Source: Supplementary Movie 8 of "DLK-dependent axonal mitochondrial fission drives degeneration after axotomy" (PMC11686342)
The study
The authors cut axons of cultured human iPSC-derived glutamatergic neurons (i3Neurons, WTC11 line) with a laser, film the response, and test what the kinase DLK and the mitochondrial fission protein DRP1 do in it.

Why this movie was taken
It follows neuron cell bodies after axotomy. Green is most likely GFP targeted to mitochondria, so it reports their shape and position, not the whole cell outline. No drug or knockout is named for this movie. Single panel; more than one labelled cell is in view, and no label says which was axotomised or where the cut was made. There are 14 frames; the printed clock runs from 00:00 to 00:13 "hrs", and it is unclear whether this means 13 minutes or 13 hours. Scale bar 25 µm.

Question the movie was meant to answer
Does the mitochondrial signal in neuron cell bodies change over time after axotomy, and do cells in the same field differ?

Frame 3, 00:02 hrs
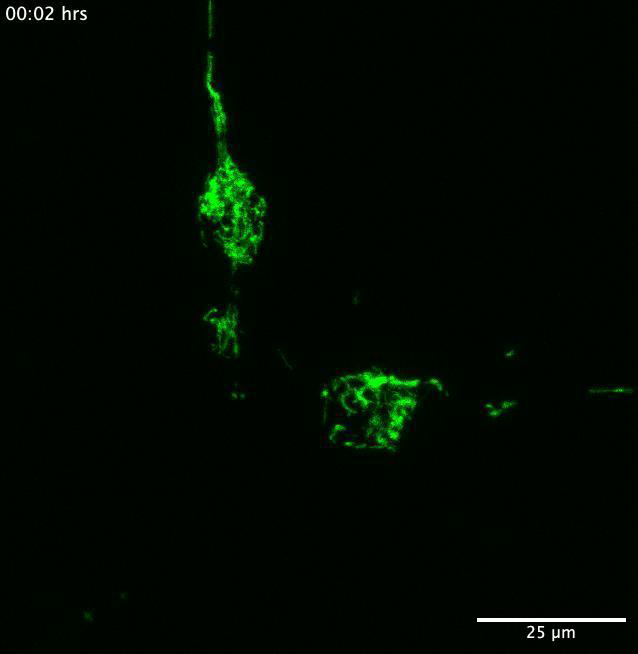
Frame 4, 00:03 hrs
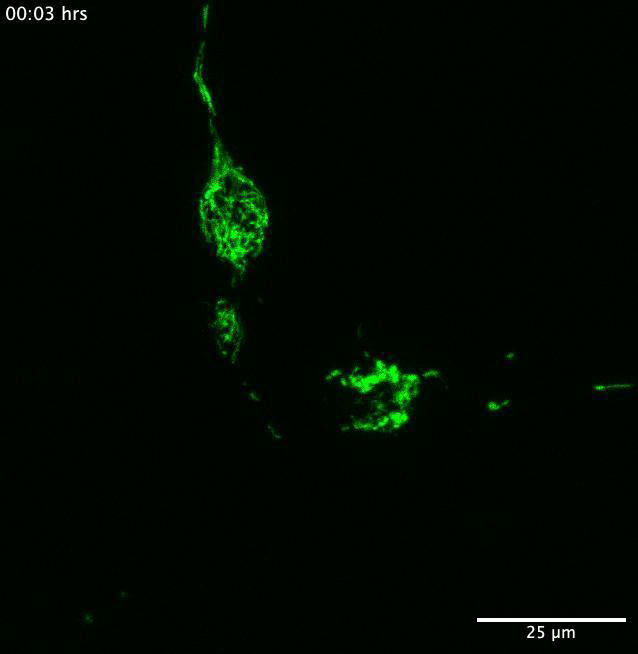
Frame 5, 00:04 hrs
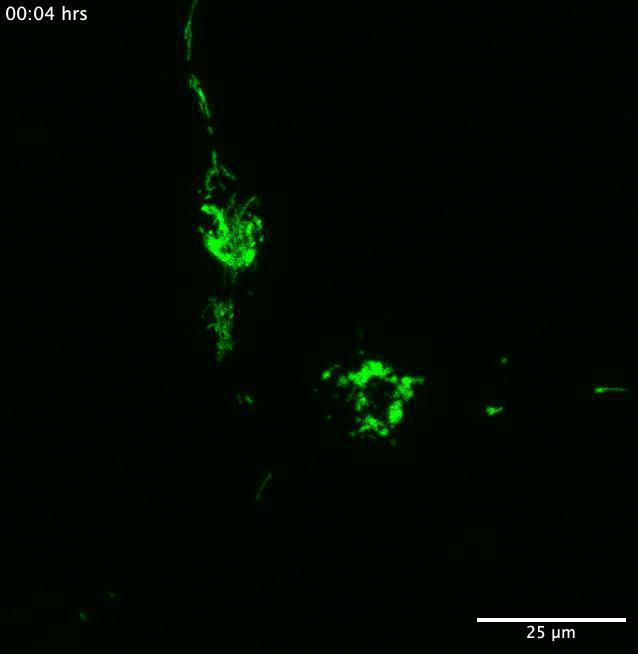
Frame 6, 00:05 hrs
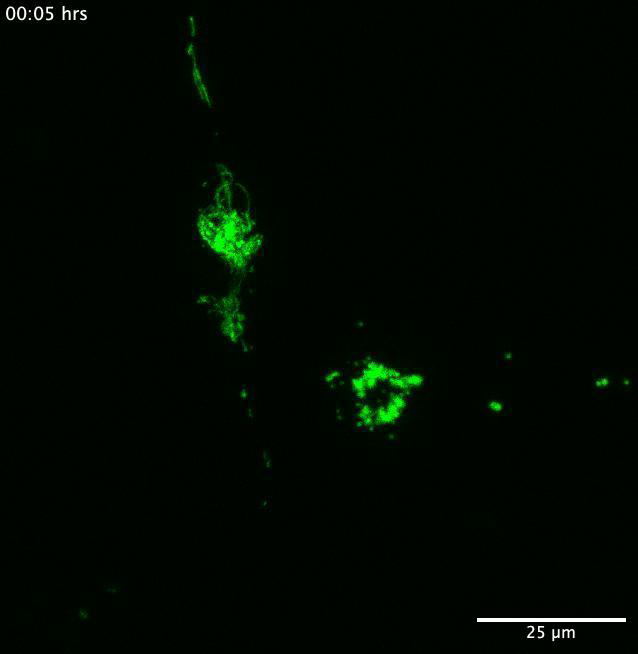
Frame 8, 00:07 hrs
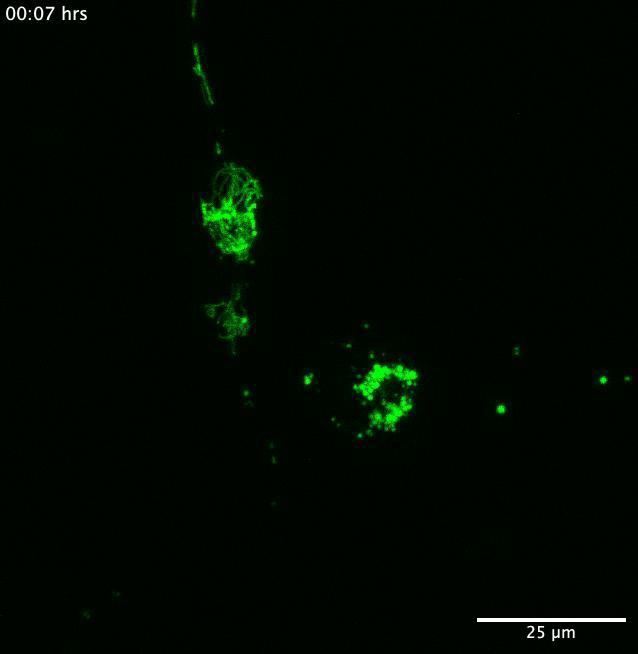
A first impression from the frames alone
Mitochondria clump and bead before the cell loses its cytoplasm. Seen: curved tubules at 00:02 become thick clumps at 00:03-00:05 and an open ring of distinct beads by 00:07. From the earlier notes on the companion mApple film: the soma outline is intact through 00:06, then balloons and leaks. The mitochondrial change therefore comes first and is not simply the result of rupture. Inference: mitochondria may report, or contribute to, a commitment to lytic death several frames ahead. The beads look wider than the starting tubules, which division alone would not produce, so swelling probably contributes, although brightness exaggerates width.

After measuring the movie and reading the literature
Injured neuron's mitochondria clump before it bursts
In one injured human neuron, the thread-like mitochondria clumped a few frames before the cell body ballooned and lost its contents, but its axon was already fading, and what caused either change was not tested.

Missing tests first: no potential, calcium or dye-entry signal exists in these files, and only one axotomised soma was filmed with mito-GFP. Cause and 'commitment to lytic death' are therefore untested.

In that one cell (1 of 1) the observation is real. Curved mitochondria of frames 1-3 become clumps in frames 4-5, a ring of granules in 6-7, and clearly separate beads in frame 8. Supplementary Movie 9 is the cytoplasmic mApple channel of the same field, so the labels of Movies 8 and 9 are swapped. There the soma shrinks by 30% to frame 6, re-expands in frame 7, and is a dim balloon in frame 8. Clumping leads visible loss by four frames. The beading does not lead so clearly: isolated axonal mitochondria round in frames 6-7, but separate soma beads appear together with the balloon.

Two parts of the interpretation need correction. Mitochondria are not the earliest sign: mApple in the cut axon is down a fifth by frame 3, nearly half by frame 4 and two-thirds by frame 7, while the uncut neurite varies but stays above its start until frame 8. This fits the authors' account that soma change follows axon degeneration. And swelling is not required. An 8.4 um axonal thread ends as one 2 um body and one bead, and a neighbouring cluster as one body. A thin tubule shortening at constant volume gives a sphere near 1.5 um if it was 0.5 um wide, which resolution cannot confirm.

Several measurements go the other way. The uncut soma's mitochondrial area also drops from frame 4 to 5. Round objects increase in both somas, and soma ridge width does not rise. The near axonal group lost about a third of its signal, and the far group passed through a doublet, so division or loss took part. The neighbour clumps late without bursting by frame 14, so clumping alone does not predict rupture.

In Movies 1 and 6, axonal mitochondria both divide and shorten. Division probably contributes here, although the paper found DRP1 phosphorylation raised in axons and not cell bodies at two hours.

The paper reports soma fragmentation and death in one sentence and shows this cell before and after in Fig. 1n. What remains is the intermediate order and the balloon-and-leak form in one cell. The same order is known in pyroptotic macrophages, and shortening with widening in NMDA-treated neurons. It is a modest new case of a known kind, with an unproven frame interval.

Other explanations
Not mutually exclusive.
1. DRP1-driven fission contributes: about 50%. For: Movie 6 objects 56 to 117, Movie 1 14-15 to 28-33 (the Movie 1 jump includes the laser-site speckle); the far group passes through a doublet plus bead; paper shows DRP1 dependence in axons. Against: pDRP1 rose in axons but not cell bodies at 2 h; the near group ends as one body.
2. Matrix swelling needed: about 20%. For: wider bodies. Against: width is explained by shortening; soma ridge width does not rise. Resolution prevents a volume test.
3. Compaction by soma shrinkage: about 30% as contributor to clumps (area down 30% by frame 6); does not explain isolated axonal bodies.
4. Undetected leak before frame 4: about 15%; near-saturated soma hides small losses.
5. Culture decline or phototoxicity: about 20% as contributor. The uncut cell fades and condenses but does not burst by frame 14.
6. Saturation or focus artefact: about 5%; isolated shapes change lastingly.

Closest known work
Nearest opened: PMC11686342 (source): same cell, soma fragmentation with death. Left as new: only the frame order, the balloon-and-leak form and the rounding of two axonal groups, in one cell.
PMC6294780 (opened, passages): mitochondria round and fragment before Sytox-marked rupture in macrophage pyroptosis; same order, other cell and trigger.
PMC4368532 (opened, passages): NMDA makes neuronal soma mitochondria shorter and wider, with the caveat that volume may not rise; no axotomy or rupture.
PMC3642144 (opened, passages): rounded mitochondria and dying neurons after oxygen-glucose deprivation.
PMC5762872 (not opened, search abstract only): uncoupled mitochondria shorten to spheroids without fission.
PMC10477226 (not opened, search listing): laser axotomy of iPSC neurons, Tau readout.

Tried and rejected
Hessian isotropy, per-ridge width and round-object fraction in the crowded somas: did not separate cut from uncut cell although the difference is visible by eye; not usable as proof either way. Signal conservation as proof of rounding without swelling: dropped, the near group lost about a third. Saturation as cause: few green pixels saturated. Unsynchronised companion: rejected, same field and clock, late-frame correlation up to 0.65 at shifts of 0-1 px. Field-wide focus or bleaching as whole cause: neighbour keeps visible tubules to frame 9. Mitochondrial change as first event: not supported, axon dims earlier. Separate soma beads as an early warning: rejected, they coincide with the balloon.

